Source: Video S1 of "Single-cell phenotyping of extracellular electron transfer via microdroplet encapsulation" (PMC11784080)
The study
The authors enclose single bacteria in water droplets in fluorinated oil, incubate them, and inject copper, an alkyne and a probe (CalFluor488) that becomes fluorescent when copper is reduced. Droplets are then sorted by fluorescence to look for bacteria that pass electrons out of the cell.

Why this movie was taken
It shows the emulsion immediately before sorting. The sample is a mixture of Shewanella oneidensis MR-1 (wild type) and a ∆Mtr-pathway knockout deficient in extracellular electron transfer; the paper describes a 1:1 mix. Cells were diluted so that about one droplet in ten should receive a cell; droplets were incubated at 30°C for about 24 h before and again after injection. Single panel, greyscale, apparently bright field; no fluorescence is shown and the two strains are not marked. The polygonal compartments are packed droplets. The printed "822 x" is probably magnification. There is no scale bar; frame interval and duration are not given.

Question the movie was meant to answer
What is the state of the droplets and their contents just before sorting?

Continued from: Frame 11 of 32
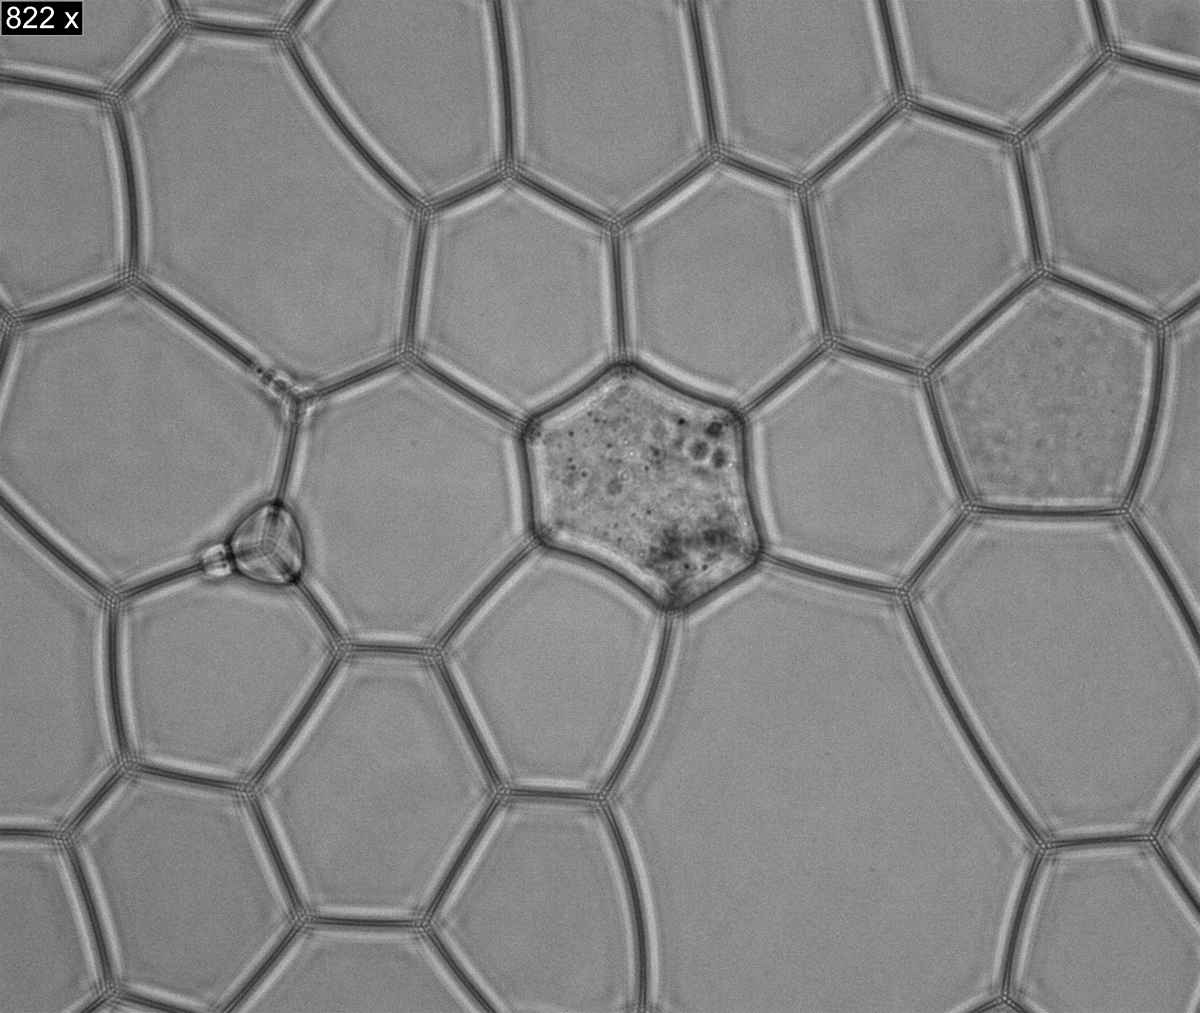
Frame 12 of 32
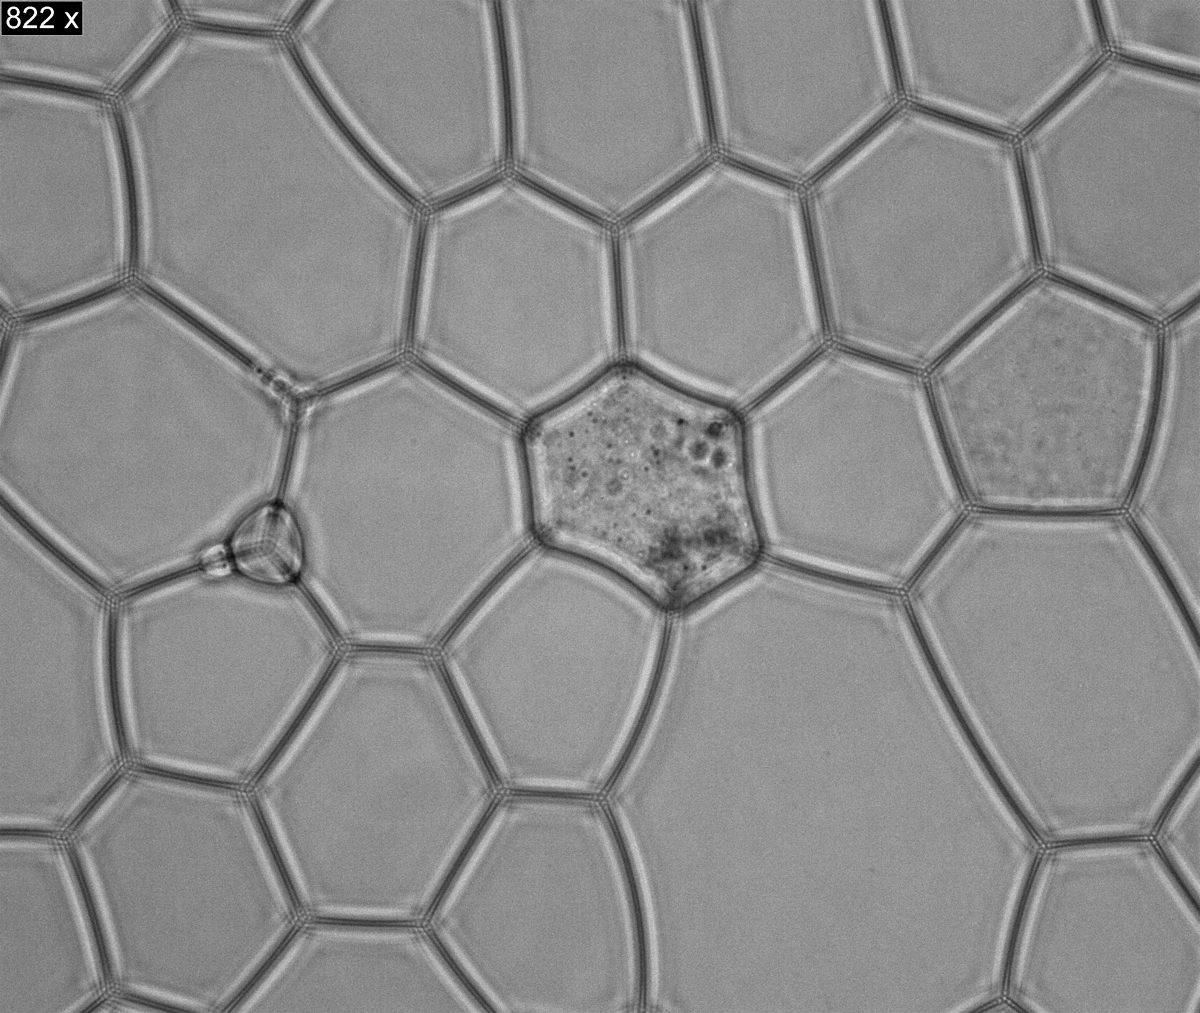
The two cultures do not visibly change state over this step. In the central droplet, the granules, rounded bodies and dark aggregate stay in register to within a small fraction of a granule's width, and the second droplet's pattern is almost the same as in the previous frame. Brownian motion remains enough to explain most of the slight shifts.

A stable appearance does not mean the cells are chemically idle, because respiration and copper reduction need not move anything visible. In *Shewanella*, oxygen competes with outside acceptors for respiratory electrons, and the Mtr complex is made when oxygen is absent or limited (PMC9973256). Fluorinated oils generally carry oxygen well, but a crowded population could still consume it faster than it arrives. If the central droplet's cells are alive and respiring, they probably experience less oxygen than the sparser population, which would favour Mtr-dependent electron export in wild-type cells. Neither oxygen nor copper reduction can be read from these frames.

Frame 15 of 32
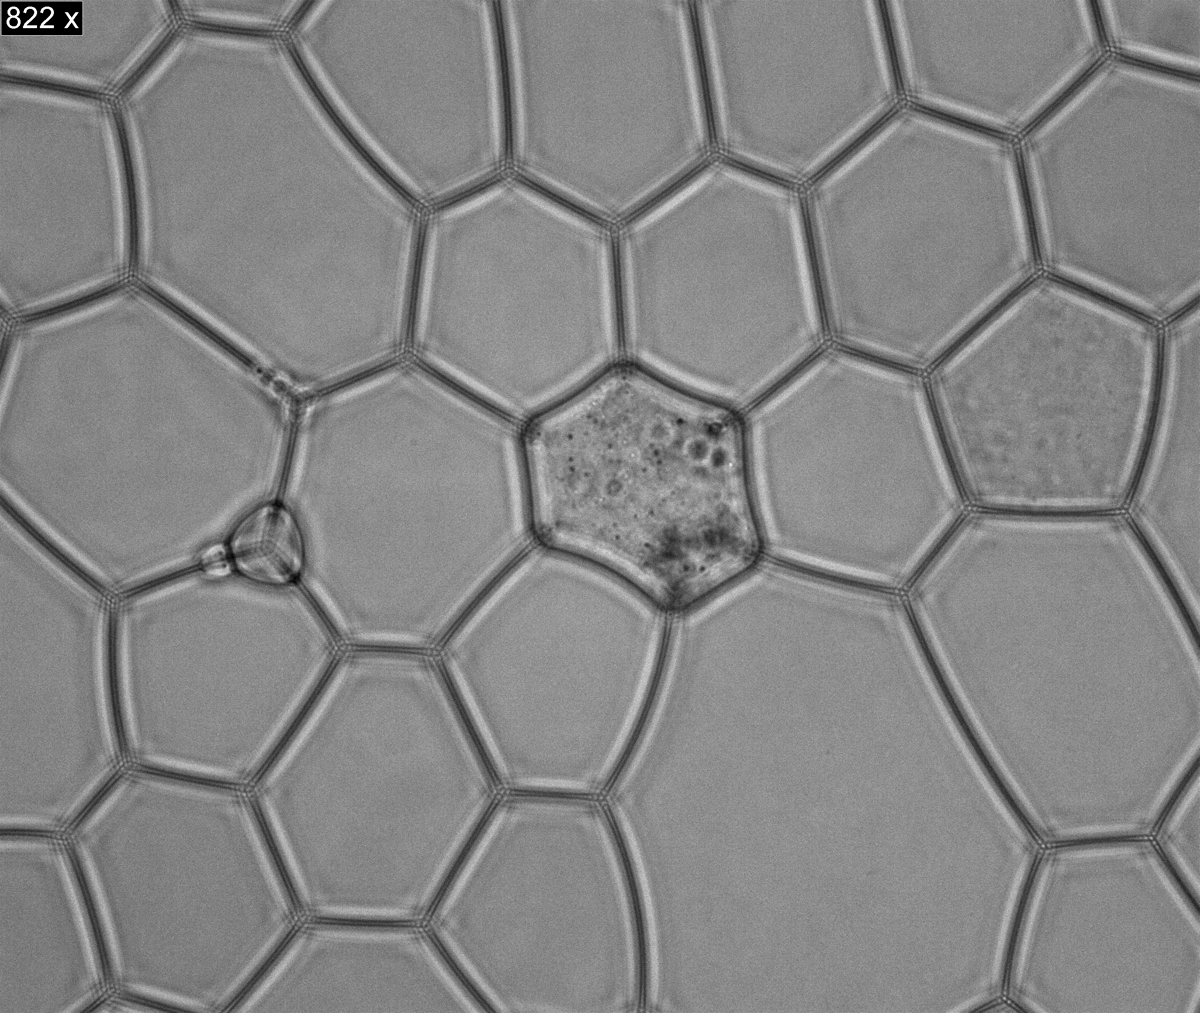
The two cultures hold their organisation across these three steps, with no visible growth, dispersal or leakage. In the central droplet the dark aggregate and rounded bodies keep their positions while granules between them wander by about a quarter of their width. The isolated rounded body's centre becomes paler, and a dark granule begins to show at the aggregate's edge, both as small movements through focus would produce. In the second droplet, specks keep creeping along the lower film.

If the held material is cells, being stuck need not stop them from passing on electrons. The Mtr pathway in wild-type *Shewanella* can reduce acceptors touching the outer membrane, and secreted flavins can carry electrons farther. Here the copper was supplied in solution, so it can diffuse to cells whether they are clumped or suspended. Cells deep in the aggregate might still receive less copper, since outer cells and their surface polymers could bind or reduce it first. Some of the dark material could equally be copper-containing precipitate, which bright field cannot distinguish from packed cells.

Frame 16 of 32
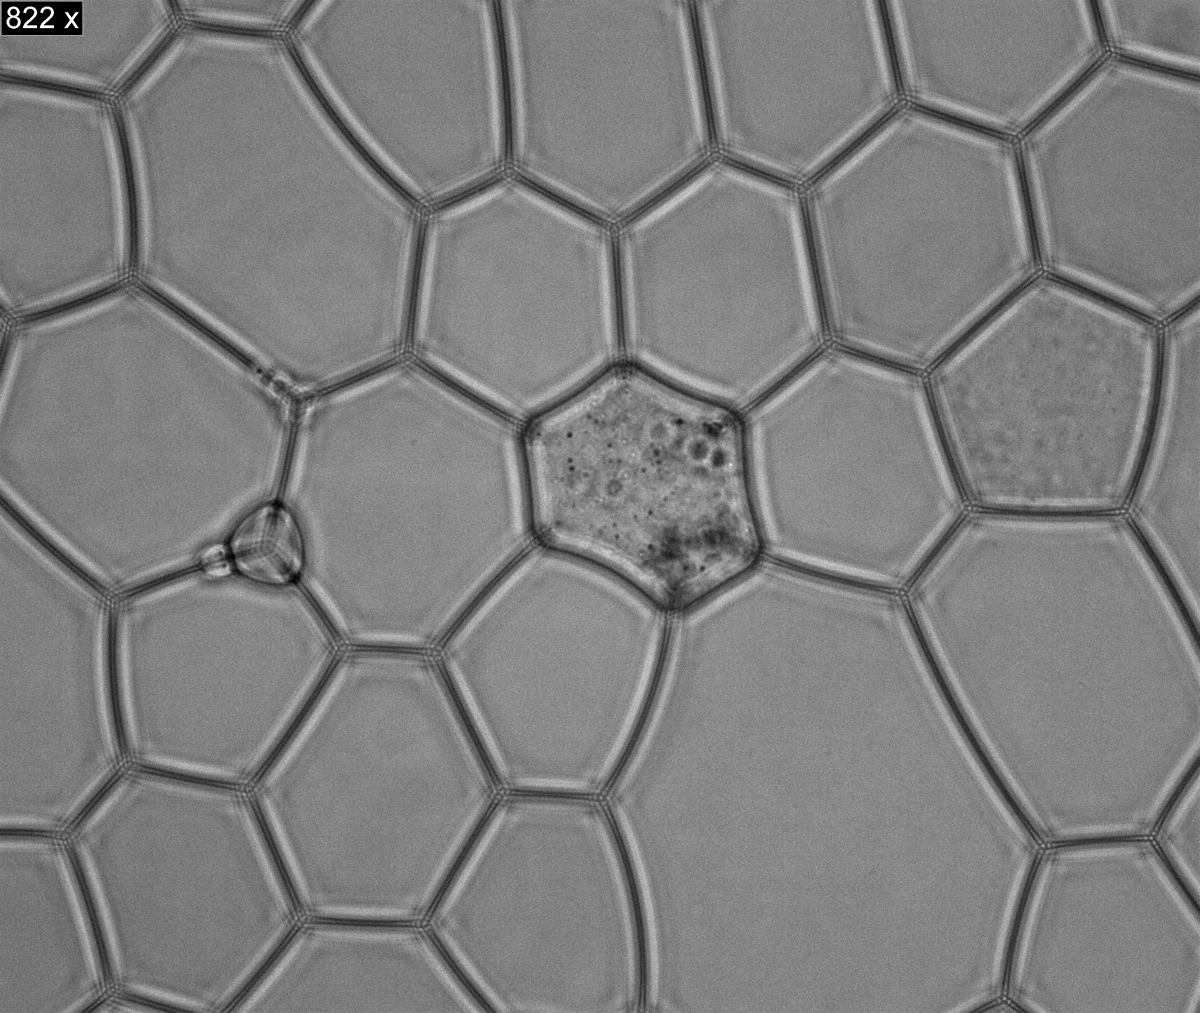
The cultures stay in the same state over this single step. In the central droplet the aggregate and rounded bodies remain in register while granules shift slightly and the granule at the aggregate's edge darkens, and the second droplet's coarse mottling is unchanged.

The oil films also keep their curvature, so no visible volume of water passes between droplets. The inward bow has more than one possible cause. The clear neighbour just below the central droplet has only five sides, and in packed emulsions, surfactant-coated films meeting at similar angles make few-sided droplets bulge, so packing probably explains part of that wall. The central droplet itself has six sides, however, and packing at equal angles would give such a droplet little net bowing; here five walls bow inward and only the one shared with the largest droplet is flat. Loss of water after cells used up solutes could contribute, as could surface-active cell products that weaken its films. Wall shape is thus suggestive but weak evidence for past metabolism and none for electron transfer.

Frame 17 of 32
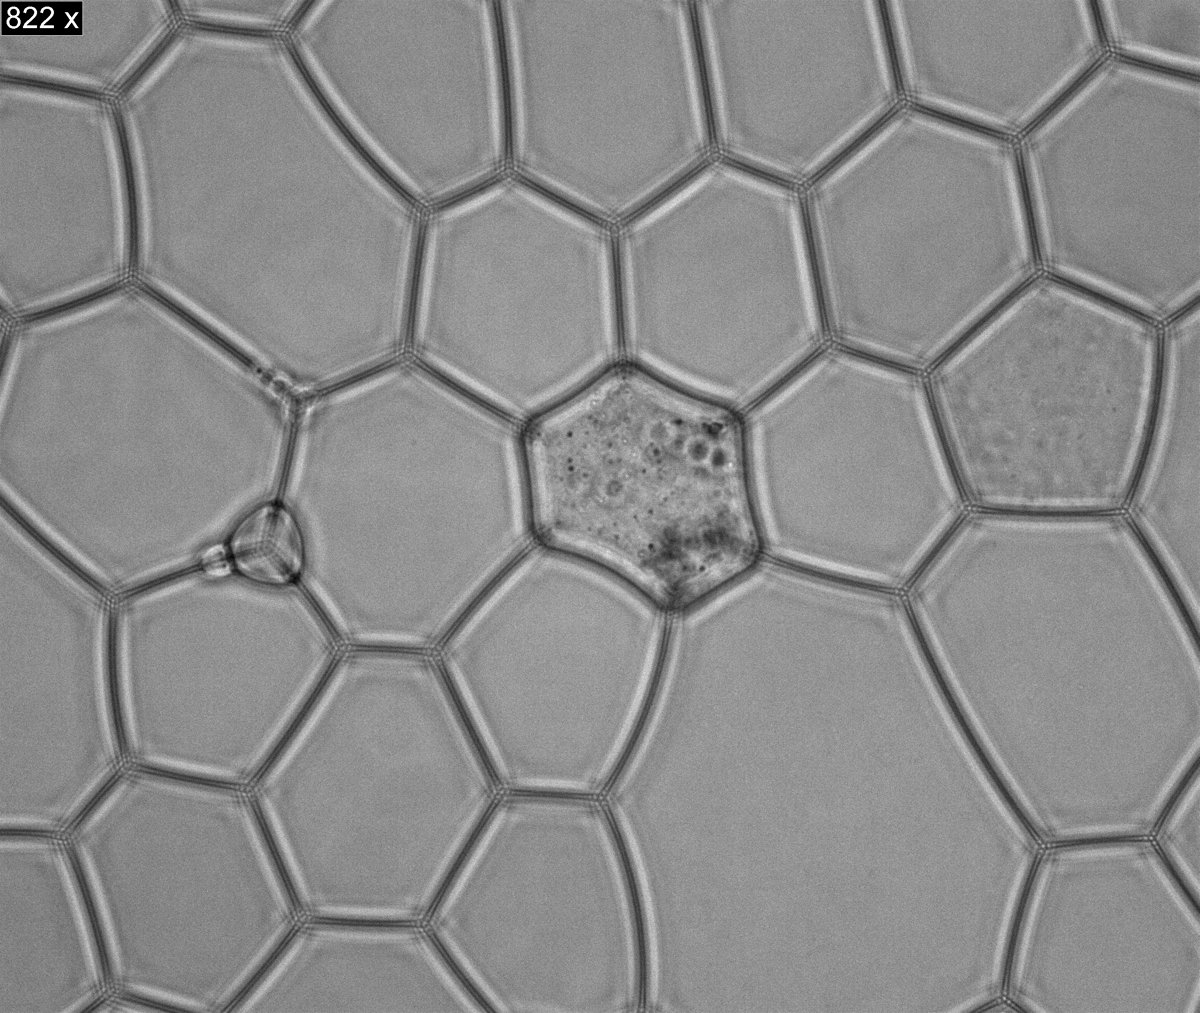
The cultures do not visibly change state over this step. In the central droplet the aggregate, rounded bodies and distinct granules stay in register to within a small fraction of a granule's width, and the second droplet's coarse mottling is unchanged while its faintest specks shift slightly.

The rounded bodies deserve caution as evidence of growth. *Shewanella oneidensis* cells are normally short rods, yet these bodies are round and far larger than the surrounding granules. The paired ones have a dark centre with a pale rim, and the isolated one is a dark ring with a paler centre. They are probably not single healthy cells. Compact cell clusters, trapped oil or precipitate are possible, and particles out of focus would also look ringed. Their nearly fixed positions, beside granules that slowly wander, suggest that they are settled, attached or simply too large to diffuse far. The amount of visible material in this droplet therefore should not be read directly as its number of respiring, copper-reducing cells.

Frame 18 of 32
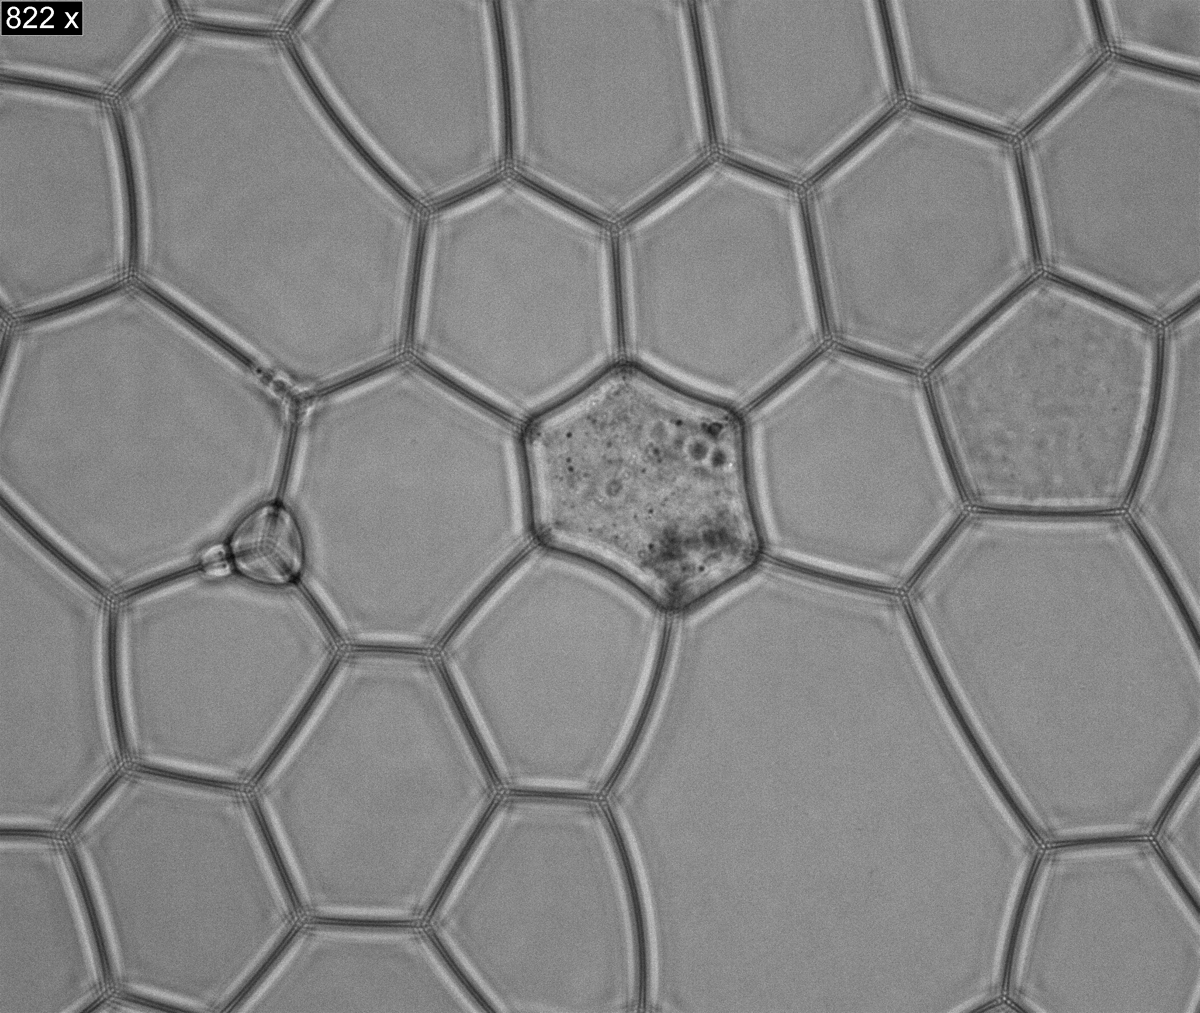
The cultures keep the same visible state over this step. In the central droplet the aggregate and rounded bodies stay in register while granules shift by about a tenth of their width, and the second droplet changes only in its finest specks.

Only the appearance is constant, and with no frame interval, even dividing cells could look unchanged if the movie spans seconds. After about a day before injection and another after it, many cells have probably run low on nutrients or oxygen and slowed their division. Slow growth would not by itself stop copper reduction, since cells with remaining electron donor can keep respiring. Probe product also accumulates, so a droplet's fluorescence at sorting would reflect its history of copper reduction more than its activity at this moment. Some of that signal could come from Mtr-independent reductants, including any released by damaged cells, giving even knockout droplets a background.

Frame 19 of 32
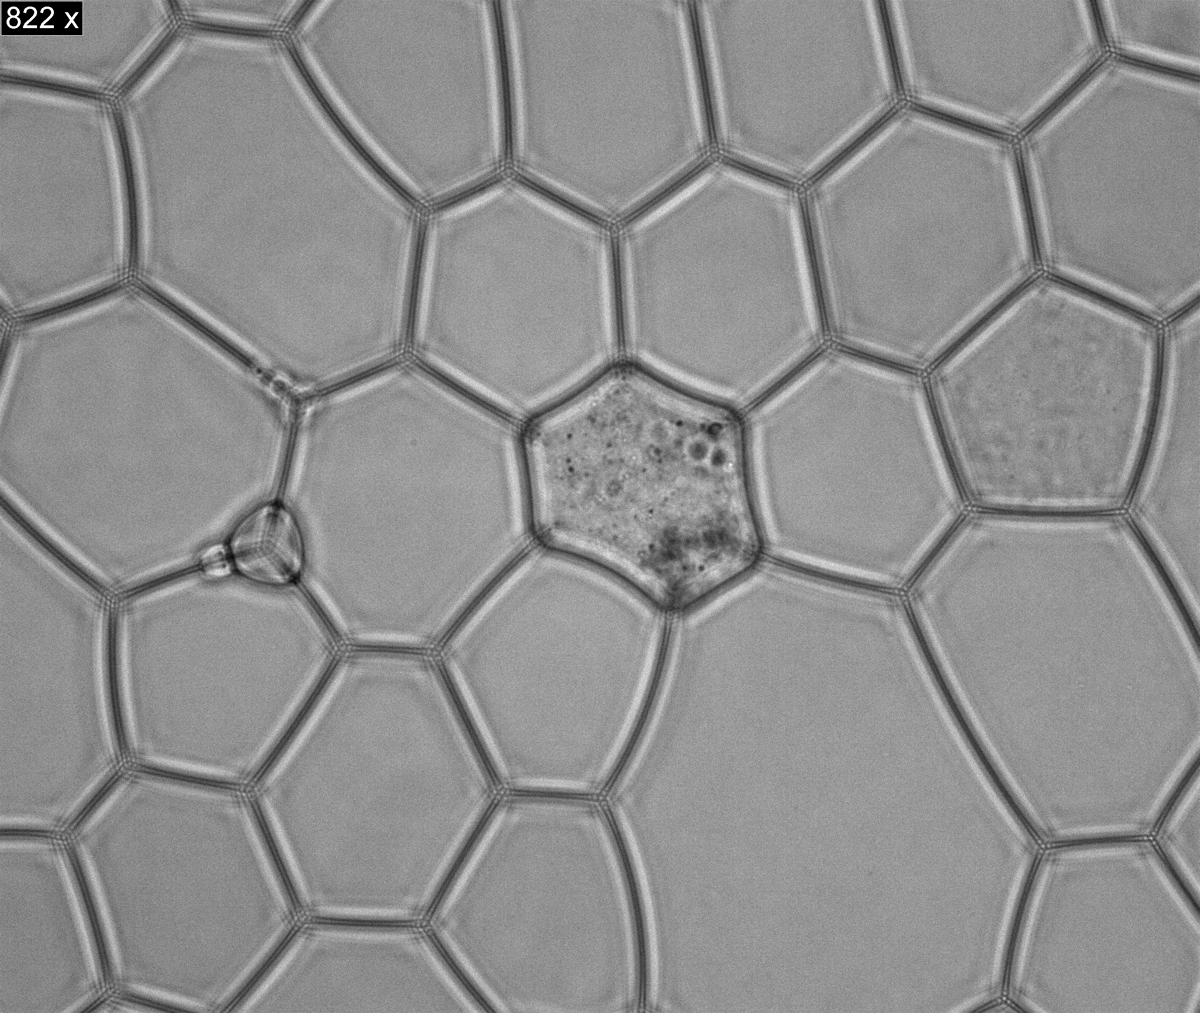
The cultures do not visibly change state over this step. In the central droplet the aggregate and rounded bodies stay in register, and a small dark granule starts to show beside the rounded body in the corner, which it had overlapped. The second droplet's pattern is nearly unchanged.

Droplet volume is another influence on the readout. The two populated droplets are of ordinary size, so neither needs merging to explain it. The droplets with a few faint specks, the largest one and its right-hand neighbour, are both larger than usual. Random seeding favours larger volumes, and merging could have brought contents together, so either could explain why they are not quite empty. If injection adds a similar volume to each droplet, larger droplets would dilute the copper, alkyne and probe more, and the same number of cells would make a weaker concentration of product. Copper stress should also ease with dilution. Two droplets with equally active wild-type cells could therefore differ in fluorescence simply through volume. Reagent delivery is not visible here, so this remains a possibility rather than a finding.

